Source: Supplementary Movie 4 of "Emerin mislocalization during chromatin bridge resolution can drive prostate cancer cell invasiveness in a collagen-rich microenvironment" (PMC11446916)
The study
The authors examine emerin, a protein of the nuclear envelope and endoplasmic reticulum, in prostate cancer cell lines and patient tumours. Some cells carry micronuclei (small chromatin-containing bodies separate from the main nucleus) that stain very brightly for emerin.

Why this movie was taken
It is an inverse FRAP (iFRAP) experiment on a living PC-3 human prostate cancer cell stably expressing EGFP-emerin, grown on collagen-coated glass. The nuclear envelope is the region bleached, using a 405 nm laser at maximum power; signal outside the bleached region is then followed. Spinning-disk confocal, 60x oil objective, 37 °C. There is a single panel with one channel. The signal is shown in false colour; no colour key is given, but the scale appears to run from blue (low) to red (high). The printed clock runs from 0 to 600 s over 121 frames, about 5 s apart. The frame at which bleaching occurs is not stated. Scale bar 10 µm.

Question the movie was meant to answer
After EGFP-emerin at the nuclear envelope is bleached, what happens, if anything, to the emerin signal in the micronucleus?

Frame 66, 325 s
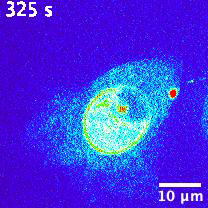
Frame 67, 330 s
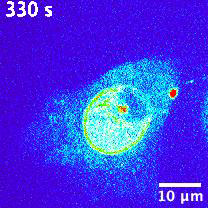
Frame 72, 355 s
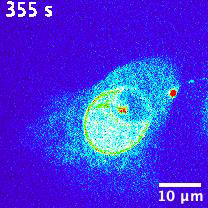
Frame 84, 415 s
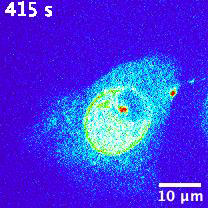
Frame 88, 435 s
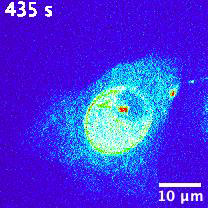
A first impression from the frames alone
The main loss of micronuclear emerin starts minutes after the neighbouring ER has mixed, then runs fast. Seen: the saturated area drops slightly at the pulse and is smaller by about 125 s. It holds from about 150 to 310 s, then collapses to a small core by 415-450 s and a speck by 530 s. The ER beside it had largely evened out within about a minute. Inference: simple first-order exchange with a diluted ER should be fastest early. A late, accelerating fall could be a display effect, because a saturated object only shrinks visibly once its hidden intensity nears the display limit. It could also be a delayed event: loss of binding sites, opening of a membrane connection, envelope rupture, or the body leaving the section. The unlabelled chromatin and clipped display leave these open.

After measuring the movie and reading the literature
Micronucleus fades late, probably partly leaving focus
In the one cell filmed, after part of the nucleus is bleached the bright emerin spot at the cell edge fades early, holds nearly steady for about 3.5 minutes, then drops sharply at about 340 s, but the nucleus changes its position or shape in the optical section during the same minutes, so the drop cannot be read as a delayed loss of protein.

The question was whether a micronucleus rich in emerin loses its signal late, after the surrounding ER has already mixed, and whether this means something other than simple exchange. The test that would decide the cause, z-stacks with a chromatin or rupture marker, cannot be run on these files. What follows concerns one micronucleus in one cell.

The time course is real. The saturated spot shrinks from 54 to about 30 pixels by 135-150 s, stays near 35 until 315 s, and is gone by about 465 s. Saturation could create such a plateau, so I measured the ring around the spot, which is hardly clipped after 120 s. It too falls early (0.199 to 0.122), stays at 0.120-0.127 until 295 s and 0.110 until 335 s, then drops to 0.044 by 400-445 s. Three overlapping measures place the break at 340 s and prefer it to one exponential. None of five simulated discs decaying exponentially under the same cap shows a plateau in the ring. The first reader's wording needs two changes: there is a substantial early loss, and the late fall slows after about 400 s.

The meaning is insecure, because the nucleus changes in the section. In its never-bleached half the rim brightens between 50 and 230 s, and the rim/interior ratio climbs from about 1.05 to 1.51 and sinks to 1.15. Bleached molecules mixing in should dim this rim, so I infer that the nucleus moved or changed shape relative to the section. The plateau spans the sharp-rim period; the spot's fall overlaps the loss of sharpness. In Movie 6 the count of emerin-rich bodies goes from two to one and back, by leaving the section or by merging.

Several measurements speak against this reading. Nuclear sharpness starts to fall about 90 s before the spot does, and at equal sharpness the spot was bright early and dim late. A bead on a fibre beside the spot stays sharp, which argues against stage drift. The spot narrows instead of blurring. No release transient was seen in nearby cytoplasm, but that test is not calibrated. Delayed release or collapse remains possible.

The authors report the decay and show this cell at 300 and 420 s. Their mean of 23 cells falls smoothly with no late break, while 20 unbleached controls remain flat. That supports slow exchange in general, although averaging could hide steps at different times. LBR shows ER-envelope exchange over minutes; I found no report of delayed micronuclear loss in limited searching.

Conclusion: a confirmed break in 1 of 1 cell, cause untested, more likely than not shaped by geometry over genuine exchange.

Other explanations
Delayed biological loss (binding sites lost, membrane link opened, envelope collapse), about 28%. For: unsaturated break at one time; bead still in focus; spot lags the nuclear change; no recovery by 600 s. Against: no release transient, as near-minus-mid cytoplasm falls smoothly from 0.020 to 0.013 across 205-440 s (sensitivity not calibrated, a slow leak would be diluted below detection); nuclear appearance changes at the same time; no chromatin or rupture marker.
Local reshaping or retraction of the cell edge carrying the spot (geometric, without a section shift), about 14%. For: long axis shortens early (sigma 3.8 to about 3 px); cytoplasm protrudes past the spot after about 400 s; far cytoplasm dims from 0.120 to 0.083 between 325 and 565 s, so the cell is changing shape. Against: lower cell edge (171-172 px) and spot centre (172.2-172.8 px) hardly move from 245 s on.
Display clipping of a smooth single-exponential loss, about 5%. For: the core is saturated until about 400 s. Against: unclipped halo and three model comparisons show the break; simulated clipping gives no halo plateau, 0 of 5.
Imaging bleach alone, about 3%. Against: the cell does not dim at 340 s; published unbleached controls (n = 20) stay near 1.0.

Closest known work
Nearest: PMC11446916 (source, opened: passages and Fig. 4): same cell and same loss after envelope bleach. It gives a smooth population mean. Left as new: only the single-cell break at 340 s (1 of 1 cell) and the simultaneous nuclear section or shape change.
PMC5261809 (opened, passages): for another inner-membrane protein, LBR, repeated bleaching of part of the envelope drains peripheral ER and unbleached envelope; envelope FRAP plateaus at 250-300 s. Same ER-envelope exchange on minute scales; no micronuclei or delay in the passages read.
PMC6802967 (opened, passages): emerin-GFP FRAP at the envelope and vesicular clearance under ER stress; no micronuclear kinetics in the passages read.
PMC10559310 (opened, passages): emerin-positive cytoplasmic DNA containers exchange soluble GFP quickly; emerin itself is not bleached in the passages read.
PMC8080619 (opened, passages): review of micronuclear rupture; no delayed emerin loss in the passages read.

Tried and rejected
Shape-constrained disc fit: hidden core amplitude and shape are degenerate (two shapes give amplitudes 6.4 or 35 for the same plateau), so only the relative time course was used.
Fixed-centre nuclear profile: suggested the nuclear section partly returned after 500 s while the spot did not, which would speak against geometry. It is confounded by nuclear translation, and the per-frame ellipse normalisation shows no such return (rim/inside 1.18 at 500 s, 1.15 at 560 s). The fitted ellipse area was noisy and was not used.
Whole-cell total signal: no usable sign of release.
Movie 2 micronucleus tracking: hot-pixel area 25-44 over 5-minute frames with no sudden loss, but the track was not checked by overlay, so it is not used as evidence.

